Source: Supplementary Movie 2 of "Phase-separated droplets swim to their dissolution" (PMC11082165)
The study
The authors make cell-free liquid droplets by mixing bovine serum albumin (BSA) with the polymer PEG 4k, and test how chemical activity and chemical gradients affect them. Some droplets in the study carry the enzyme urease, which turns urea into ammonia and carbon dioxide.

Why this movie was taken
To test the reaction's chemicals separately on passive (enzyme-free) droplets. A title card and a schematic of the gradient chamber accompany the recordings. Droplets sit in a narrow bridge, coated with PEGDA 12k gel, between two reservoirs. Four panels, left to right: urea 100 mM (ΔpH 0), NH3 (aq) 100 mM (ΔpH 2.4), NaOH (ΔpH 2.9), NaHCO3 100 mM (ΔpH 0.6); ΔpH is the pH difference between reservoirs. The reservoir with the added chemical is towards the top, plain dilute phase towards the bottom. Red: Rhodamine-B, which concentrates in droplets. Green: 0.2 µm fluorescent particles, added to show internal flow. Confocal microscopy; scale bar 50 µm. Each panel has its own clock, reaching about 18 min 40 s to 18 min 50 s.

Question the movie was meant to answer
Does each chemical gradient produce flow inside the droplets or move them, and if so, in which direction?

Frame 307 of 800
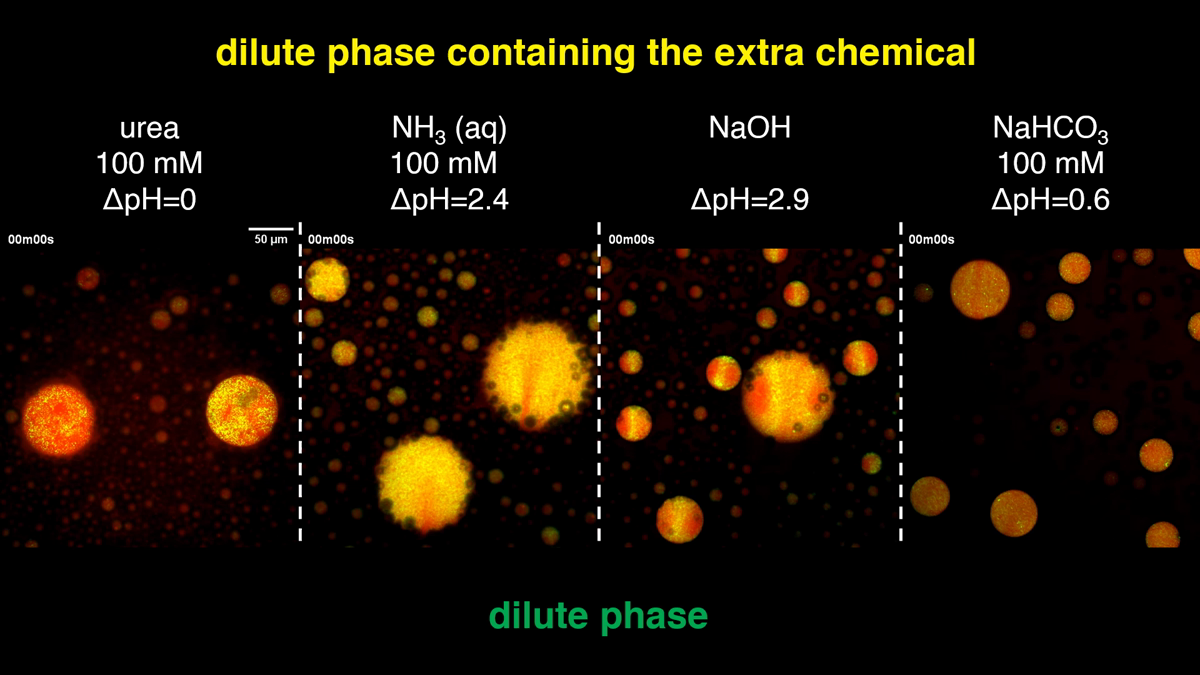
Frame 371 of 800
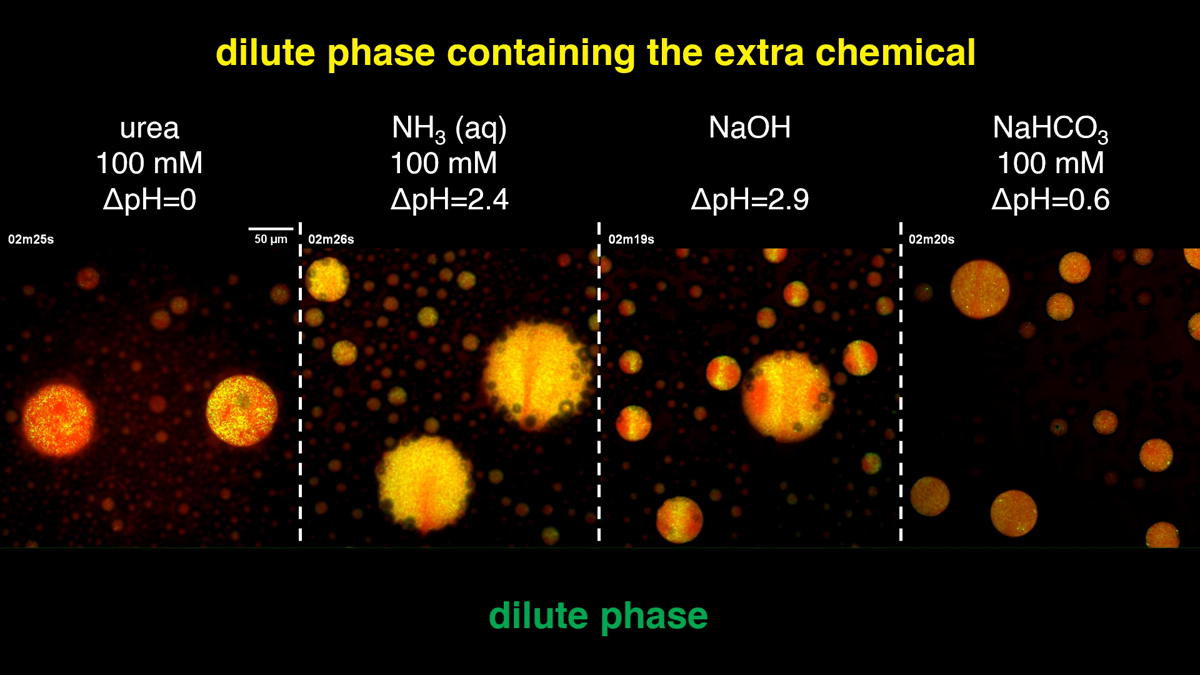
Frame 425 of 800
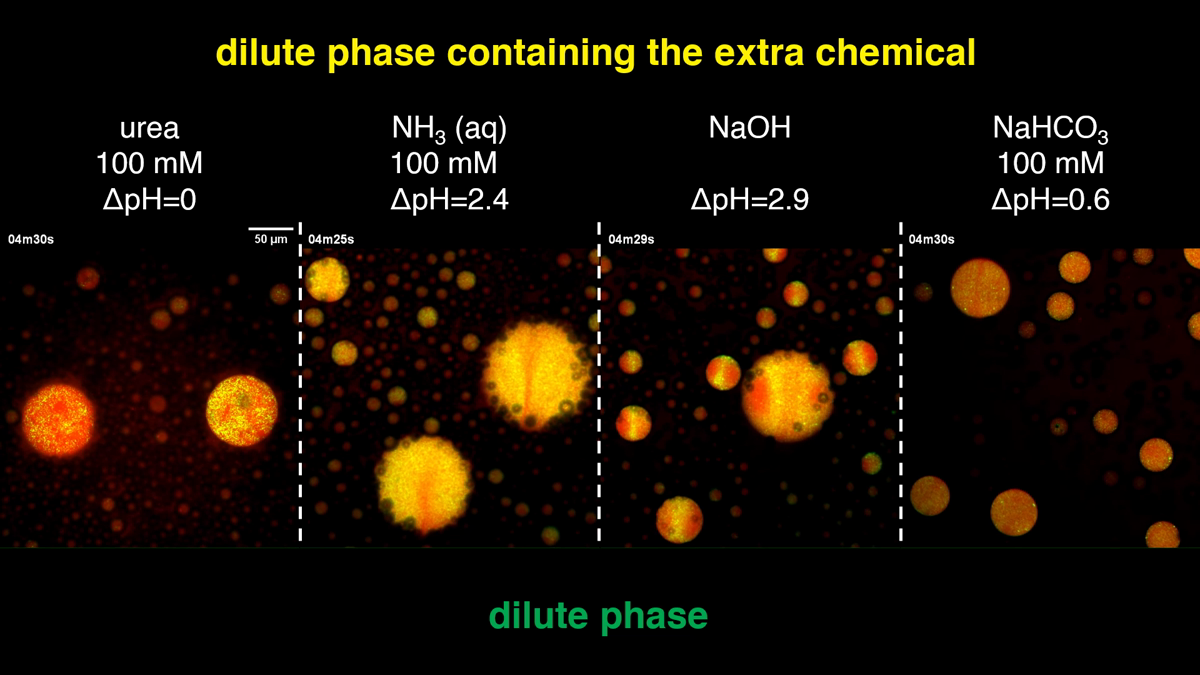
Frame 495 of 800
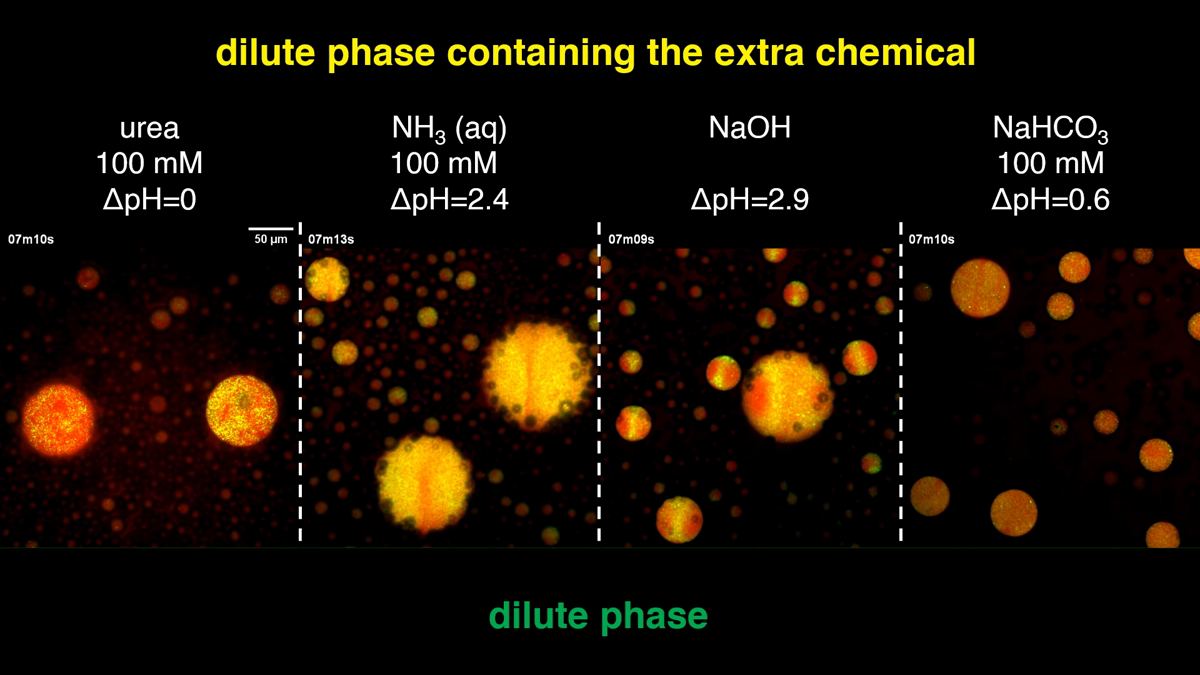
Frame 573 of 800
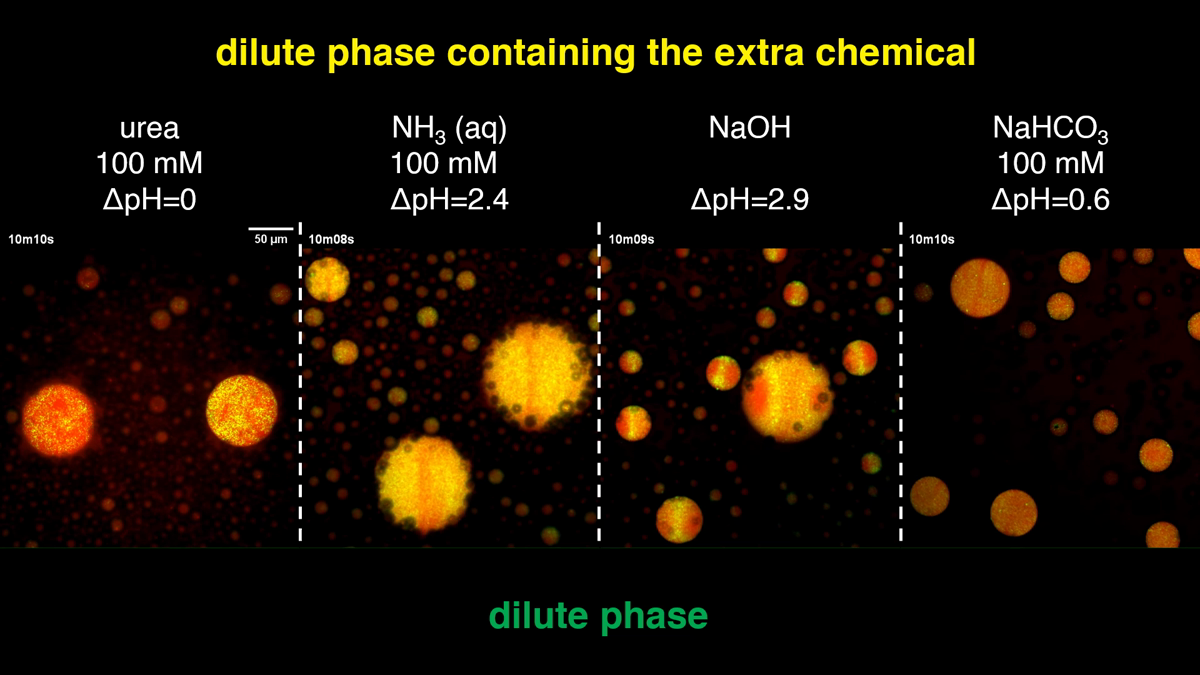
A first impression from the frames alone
Bicarbonate reverses the circulation although its source is also the higher-pH side. Seen: the largest bicarbonate core flows toward the plain phase at about 0.05-0.08 µm/s with rim return toward bicarbonate, opposite to both bases. Assuming the bicarbonate reservoir is the alkaline one, pH alone cannot set the direction. Inference: salt may raise tension or strengthen condensation, or diffusiophoresis of charged BSA in an electrolyte gradient may have the opposite sign. Since urease yields both ammonia and bicarbonate, its products could partly cancel each other in active droplets.

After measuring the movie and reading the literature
Bicarbonate reverses the stirring inside protein droplets
In one recording, 7 of 8 measured protein droplets in a bicarbonate gradient circulate the opposite way to droplets in ammonia or sodium hydroxide gradients, although the bicarbonate side is also slightly alkaline; the source paper already reports this and explains it by surface tension.

Droplets of bovine serum albumin can be stirred by a chemical gradient outside them. The first reader noticed that bicarbonate stirs them the opposite way to ammonia and sodium hydroxide, although all three sources are alkaline.

What was not tested comes first. The movies hold no pH-matched bicarbonate, plain salt or mixed ammonia-bicarbonate gradient, and the other three movies hold no bicarbonate at all. So the cause cannot be settled from the pixels.

The direction can. In 7 of 8 bicarbonate droplets the core moves towards the plain phase relative to the rim, at 0.030 to 0.064 µm/s, in every quarter of the recording; the eighth is static. The same measurement gives the opposite sense in 5 of 5 ammonia and 7 of 7 sodium hydroxide droplets, and only 0.004 to 0.007 µm/s in two urea droplets. The weakest ammonia droplet, at 0.009, is barely above that. In the largest bicarbonate droplet the core runs at 0.057 to 0.059 µm/s, as the first reader judged, but its rim return is weak. Reversing time flips the sign and the droplets barely shift, so drift is excluded.

The best explanation is a surface-tension gradient. Liquid at the surface is pulled towards higher tension and the core returns the other way, so bicarbonate should raise tension. The authors measured that it does, while ammonia and sodium hydroxide lower it. They also show that ammonia pushes the mixture towards dissolving, bicarbonate stabilises the droplets, and urea does neither. Against a neat fit, flow rises only roughly with droplet size, the zero-bicarbonate tension values scatter widely, and the chamber's gradient is curved, so my speed estimate is only a consistency check. Diffusiophoresis, which moves other condensates in salt gradients and was considered for this system earlier, may contribute.

The source paper states the finding: flow went 'toward lower pH, away from the slightly basic NaHCO3 source at pH 7.9'. It plots it in Fig. 2d and reports six independent repeats. The first reader's premise about pH sign is confirmed and their tension and condensation idea is the published one. Their diffusiophoresis alternative is set aside by the authors. Their cancellation idea is drawn in general form in Fig. 4 but not tested here; urease droplets in Movie S1 still swim together, so any cancellation there is incomplete.

Verdict: a true, well-read observation that is already the paper's own result. Only a measured cancellation point would be new.

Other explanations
1. Diffusiophoresis or bulk diffusio-osmosis of charged BSA. For: a bulk-driven flow was proposed as a second mechanism in the 2021 paper (PMC8560906), and ion gradients move other condensates (PMC10402192). Against: the authors argue Marangoni flow dominates for micron-scale droplets, and the measured tension already gives the sign. The movie cannot separate them. About 0.09 as the main cause.
2. Reversed reservoir or wrong pH sign. Against: panel label, Fig. 2 arrow and text agree. About 0.02.
3. Drift, chamber flow or display artefact. Against: core differs from rim in near-stationary droplets, urea is null, time reversal flips the sign. Under 0.01.
4. pH as the sole cause. Excluded for these recordings: alkaline sources give opposite directions.

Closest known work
PMC11082165 (source, opened): same finding, same explanation, same direction; what is left as new is only my droplet-by-droplet speeds and the one static droplet. PMC8560906 (opened, passages): urease-BSA droplets with internal flow, Marangoni and bulk diffusiophoretic mechanisms proposed; keyword search found bicarbonate only in a dye-labelling buffer. PMC10402192 (opened, passages): peptide-DNA condensates move up NaCl gradients by diffusiophoresis; different system, and towards salt. PMC11223496 (abstract only, from search): theory of reaction-driven diffusiophoresis of condensates.

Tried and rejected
Drift, splices and display artefacts. Reservoir or pH reversal. Repeat in other movies: no bicarbonate in S1, S3 or S4. A response in every bicarbonate droplet: 1 of 8 is static, perhaps stuck, which is a guess. A clean rise of speed with radius: only rough. My first count (5 of 6) was widened to all bicarbonate droplets I could segment, and became 7 of 8.

